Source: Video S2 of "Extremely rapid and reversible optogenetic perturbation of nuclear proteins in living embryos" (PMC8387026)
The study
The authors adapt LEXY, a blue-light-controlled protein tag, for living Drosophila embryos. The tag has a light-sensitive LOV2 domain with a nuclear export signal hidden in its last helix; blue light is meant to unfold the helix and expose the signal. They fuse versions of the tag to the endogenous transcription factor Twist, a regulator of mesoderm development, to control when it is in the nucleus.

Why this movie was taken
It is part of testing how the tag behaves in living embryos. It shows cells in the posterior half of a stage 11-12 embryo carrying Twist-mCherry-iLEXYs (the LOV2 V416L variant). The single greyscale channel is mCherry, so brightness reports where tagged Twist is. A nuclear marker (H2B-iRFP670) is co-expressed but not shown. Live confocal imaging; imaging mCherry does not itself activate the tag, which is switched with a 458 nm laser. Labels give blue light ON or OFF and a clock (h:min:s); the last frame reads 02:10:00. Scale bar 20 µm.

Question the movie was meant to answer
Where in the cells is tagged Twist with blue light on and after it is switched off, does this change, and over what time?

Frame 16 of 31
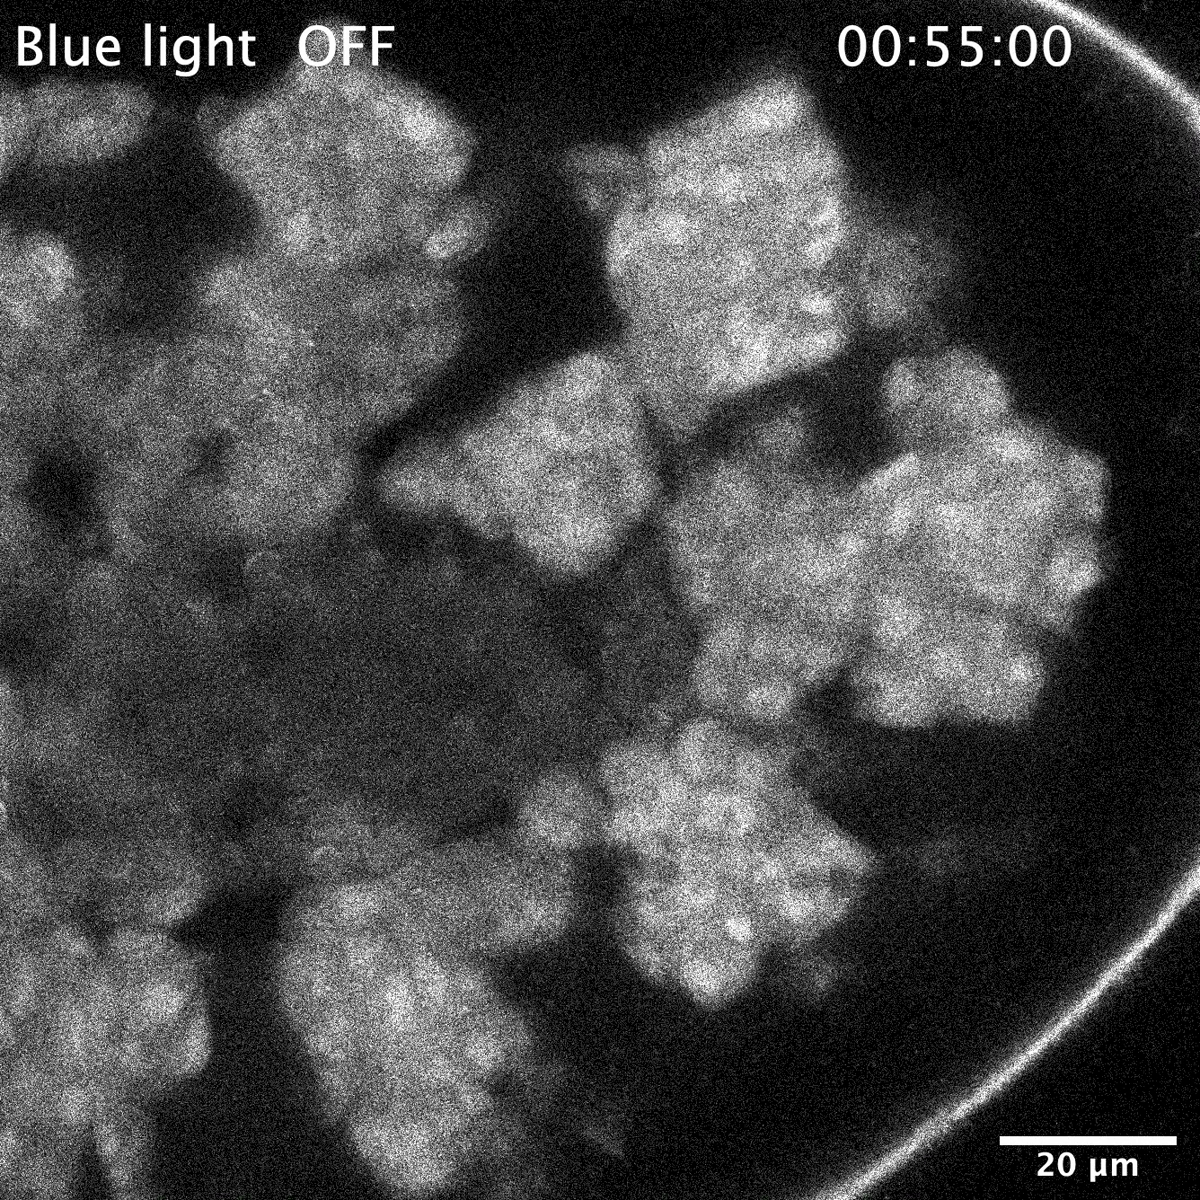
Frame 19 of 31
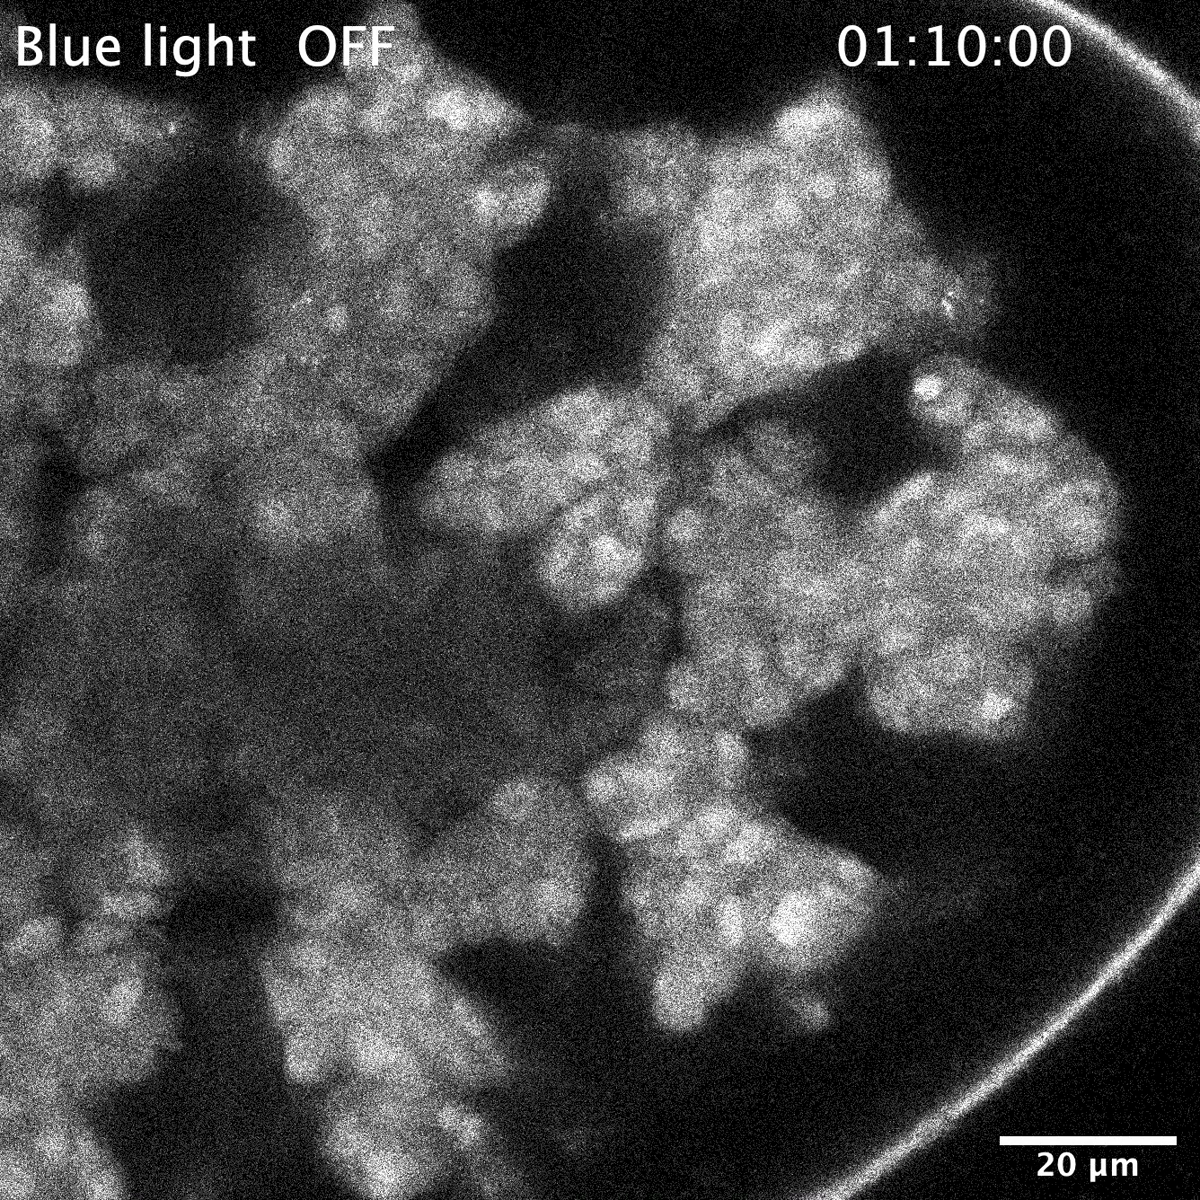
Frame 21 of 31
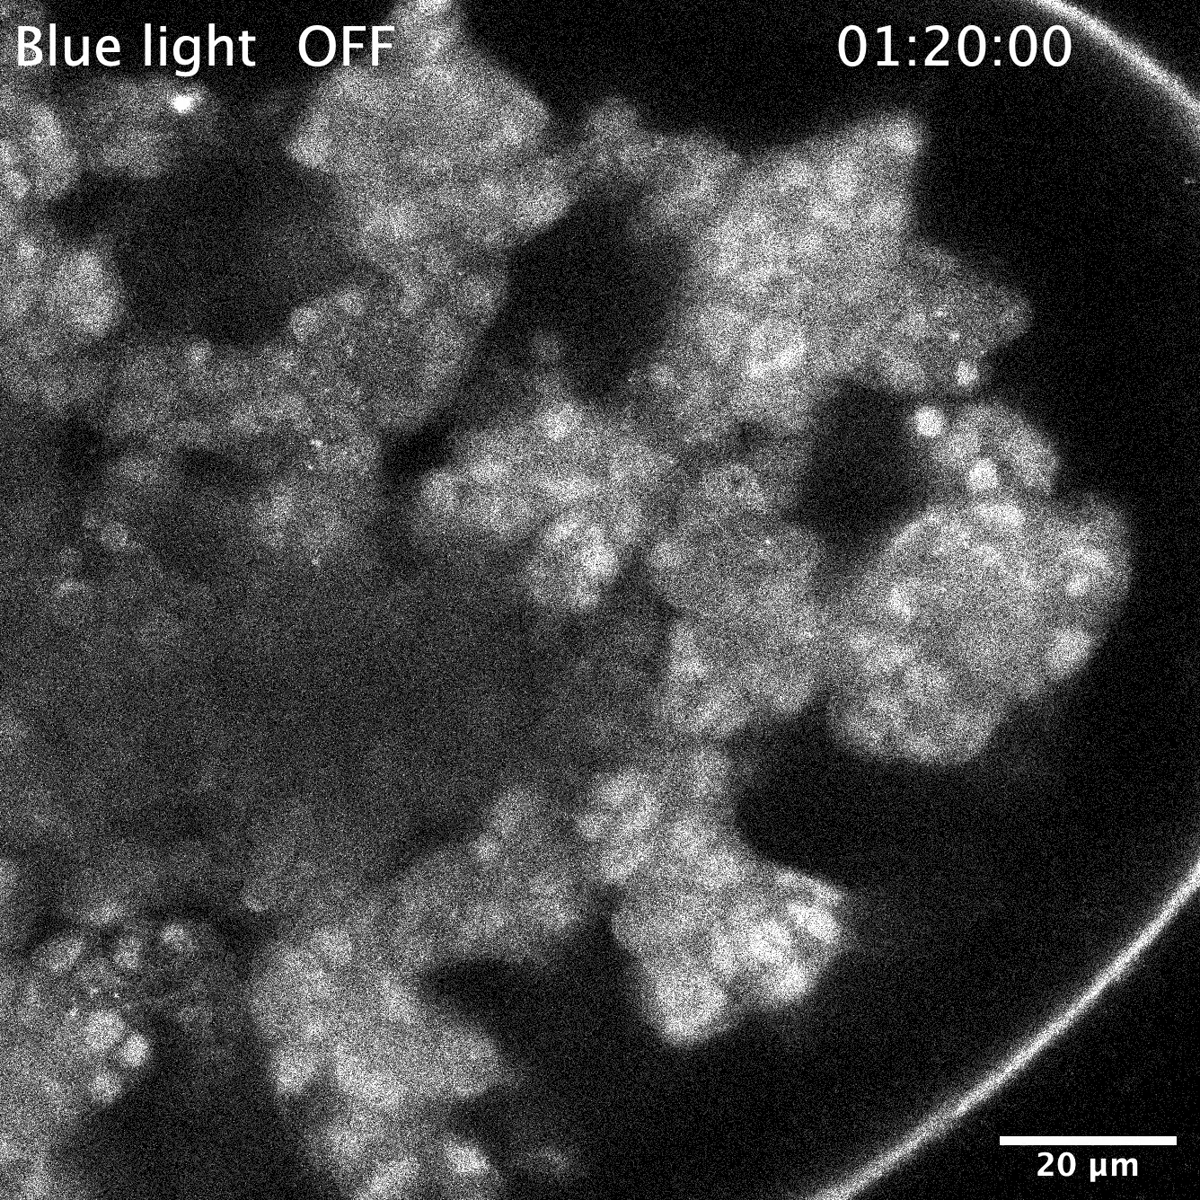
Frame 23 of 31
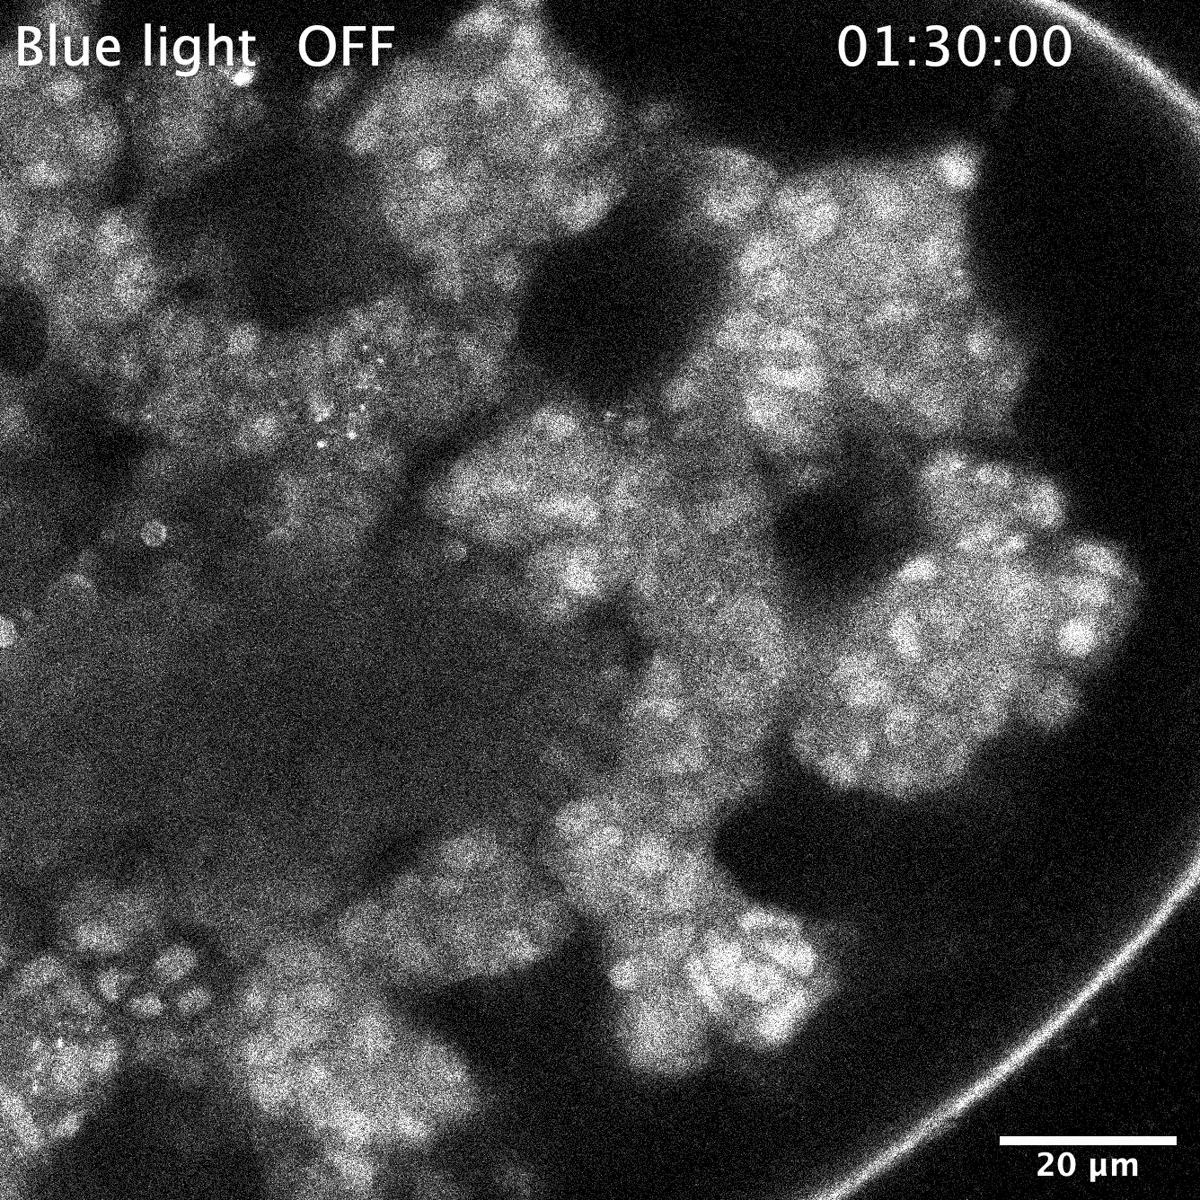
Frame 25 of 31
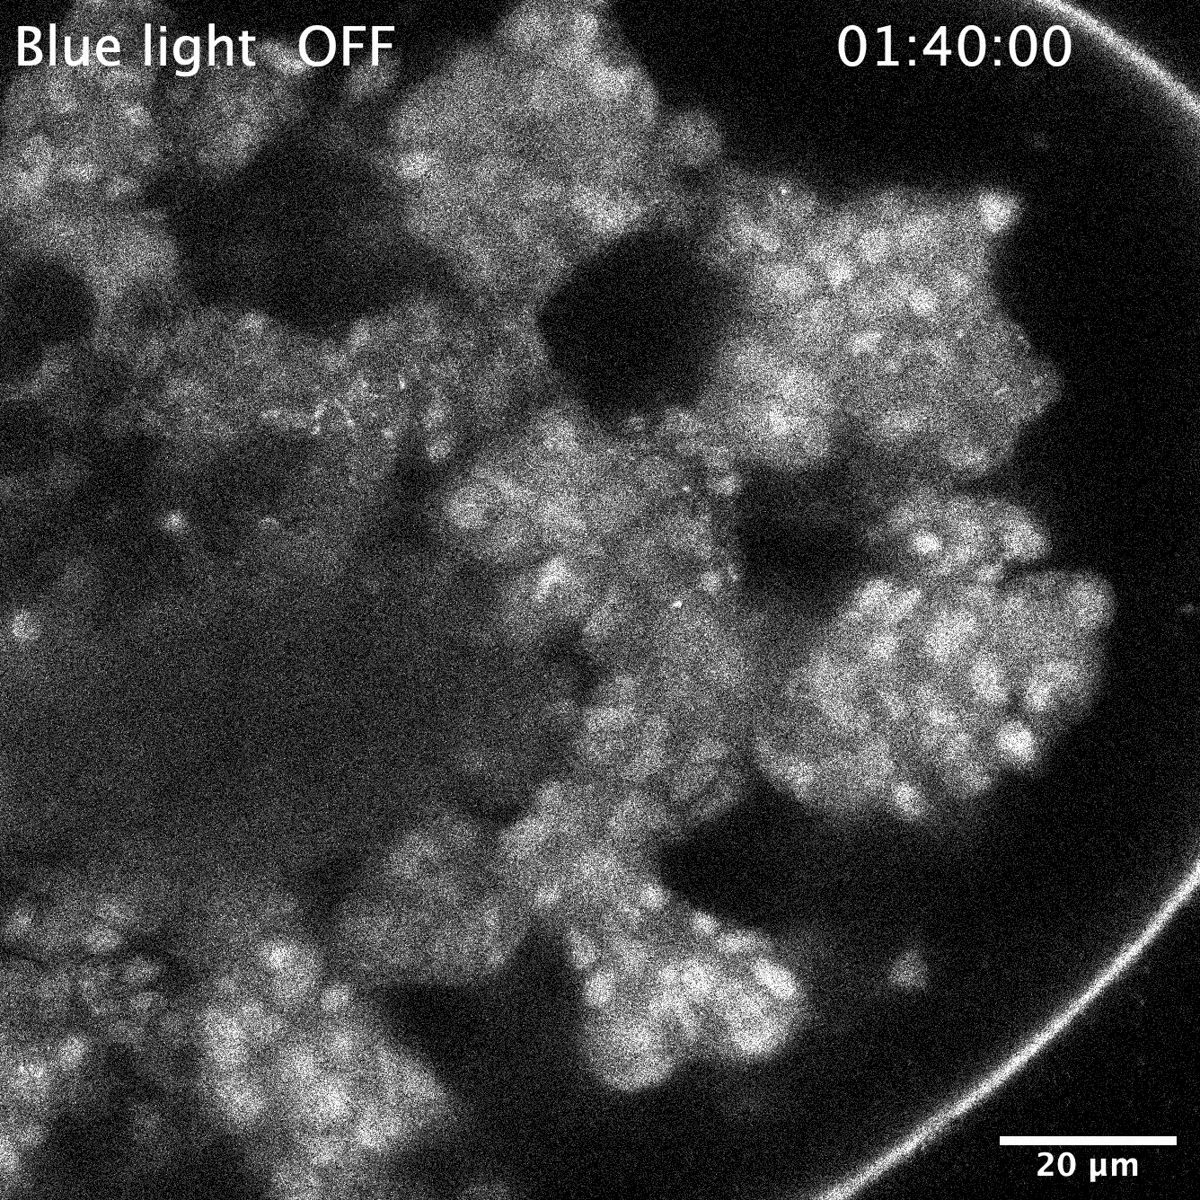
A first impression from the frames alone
Mesodermal blocks split into a bright outer part and a dimmer inner part, and the inner parts join across segments. Seen: the posterior-most block develops a brighter outer lobe and a dimmer inner lobe from about 45-60 min. The narrow neck between them later breaks, while inner lobes of neighbouring blocks come together as a more continuous inner band. Nuclear enrichment is weaker in this band. Established: low-Twist domains give rise to visceral mesoderm, whose segmental clusters join into a continuous band at about these stages, while high-Twist domains favour somatic muscle. Inference: the movie catches this sorting while Twist is returning, so tissue fate and recovery are mixed in any average.

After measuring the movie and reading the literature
Fly muscle-forming blocks split; inner halves join
In one fly embryo, blocks of future muscle tissue grow dimmer for Twist on their inner side, two blocks narrow at the waist, and their inner halves touch to form a patchy band, which fits the known separation of gut muscle from body-wall muscle but is not proven by one optical plane without a tissue marker.

The identity of the inner cells and the cause of the split cannot be tested here: no visceral marker, no 3D data, no dark time-lapse, and the nuclear channel is not shown.

The fly mesoderm is first one Twist-positive sheet. At stages 11-12 it sorts into body-wall muscle outside and gut muscle nearer the yolk. This movie times Twist's return to nuclei in the dark, but it runs over two hours through those stages, so tissue change is seen too.

In this one embryo and plane, the inner part is dimmer than the outer at 95 min in 5 of 5 blocks. In 3 of 5 the difference grows from near-equality: posterior-most 1.12 to 0.66, upper right 1.01 to 0.79, upper left 0.99 to 0.84. Lower right is erratic; lower left is already dim at 20 min and does not change, which speaks against a uniform process. In the posterior-most block the outer part brightens while the inner fades, which uniform bleaching cannot do. Two of two necks measured narrow from about 18 µm, the upper right first. The two inner halves touch from 55-65 min, and a patchy inner band follows by eye.

Corrections: the small central block is the inner half of the upper-right block. The posterior-most block reconnects by 105 min, and at a loose threshold neither neck closes. Weaker nuclear enrichment inside is not supported: contrast is higher inside in 16 of 23 block-time pairs, from few nuclei. What differs is total Twist signal.

The likeliest meaning is ordinary separation of visceral from somatic mesoderm. The paper says Twist becomes especially high in the ventral somatic domain at stage 11. Other papers place visceral primordia in segmental patches and, by late stage 11, in rows along each side. The main rival is moving tissue carrying different depths through the plane; the Methods admit Z movement. Fat body or migrating caudal cells may contribute. Dark gaps between lobes, perhaps ectoderm, may shape the necks.

The other movie is a ten-minute close-up and cannot test this. The paper shows static stage 11 blocks and pools cells in its recovery curves. The warning that fate and recovery mix in averages is fair for brightness, but the published curve is a nuclear/cytoplasmic ratio from hand-drawn regions, so a fall in total signal would largely cancel.

Verdict: a good view of probably textbook morphogenesis, unmarked, of low interest.

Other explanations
Probabilities here are for the main cause and overlap where causes combine.
1. Changing optical plane plus germ-band movement (about 25%; very likely a contributor). For: block A travels about 38 µm from 55 to 130 min (hand ROIs); Methods admit Z movement; B reconnects; E and C do not follow the gradual course. Against: A, B and D dim gradually, and nuclei stay resolvable in both lobes.
2. Another low-Twist derivative (fat body, caudal visceral cells migrating along the trunk), alone or mixed (about 20%). One channel cannot separate these; bright specks in the band may be dying cells or macrophages.
3. Slower Twist return inside (about 5%). Against: total brightness falls, and nuclear contrast is higher inside in 16 of 23 pairs.
4. Shading, bleaching or display clipping (about 5%). Against: inner is about as bright as outer until 20-35 min in A, B and D; outer B brightens as inner B dims. For: E's constant ratio could be shading; depth scattering as shape changes is not excluded.
5. Blue-light depletion disturbed sorting: untestable without a dark time-lapse; the paper finds Twist dispensable for survival at stages 11-12.

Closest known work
Nearest opened: PMC8387026 (the source): same movie, and states high/low Twist with high somatic Twist at stage 11 and a visceral/somatic branch; lacks the time course of inner dimming, necking and contact.
PMC4169254 (opened passages): late stage 11 trunk visceral mesoderm has a row of founders and two to three rows of fusion-competent cells on each side, longitudinal founders migrate along it in stage 12; same stage and tissue; no Twist decline in the passages read.
PMC1891290 (opened passages): Bagpipe and Biniou start in segmental patches of dorsal mesoderm, precursors of circular gut muscle; same primordia as I infer, no Twist levels or live splitting.
PMC4051702 (opened passages): Twist activity thresholds; passages read do not show an inner/outer split.
PMC5393633, PMC2931478, PMC12898112 (opened passages): visceral-mesoderm regulation, visceral fusion, Notch in ventral mesoderm; none reports this in what I read.
Leads recalled, not opened: Baylies and Bate 1996; Azpiazu and Frasch 1993.
Left as new: only the timing in one live embryo.

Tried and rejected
Weaker nuclear enrichment in the inner band: three runs do not support it. Progressive dimming in all blocks: fails in E and is erratic in C. Neck breaking as an absolute event: depends on threshold. Gap area at looser thresholds: leaks into outside space. Global bleaching or scaling as sole cause: rejected. Six searches found no open paper stating the band merger with Twist loss directly.

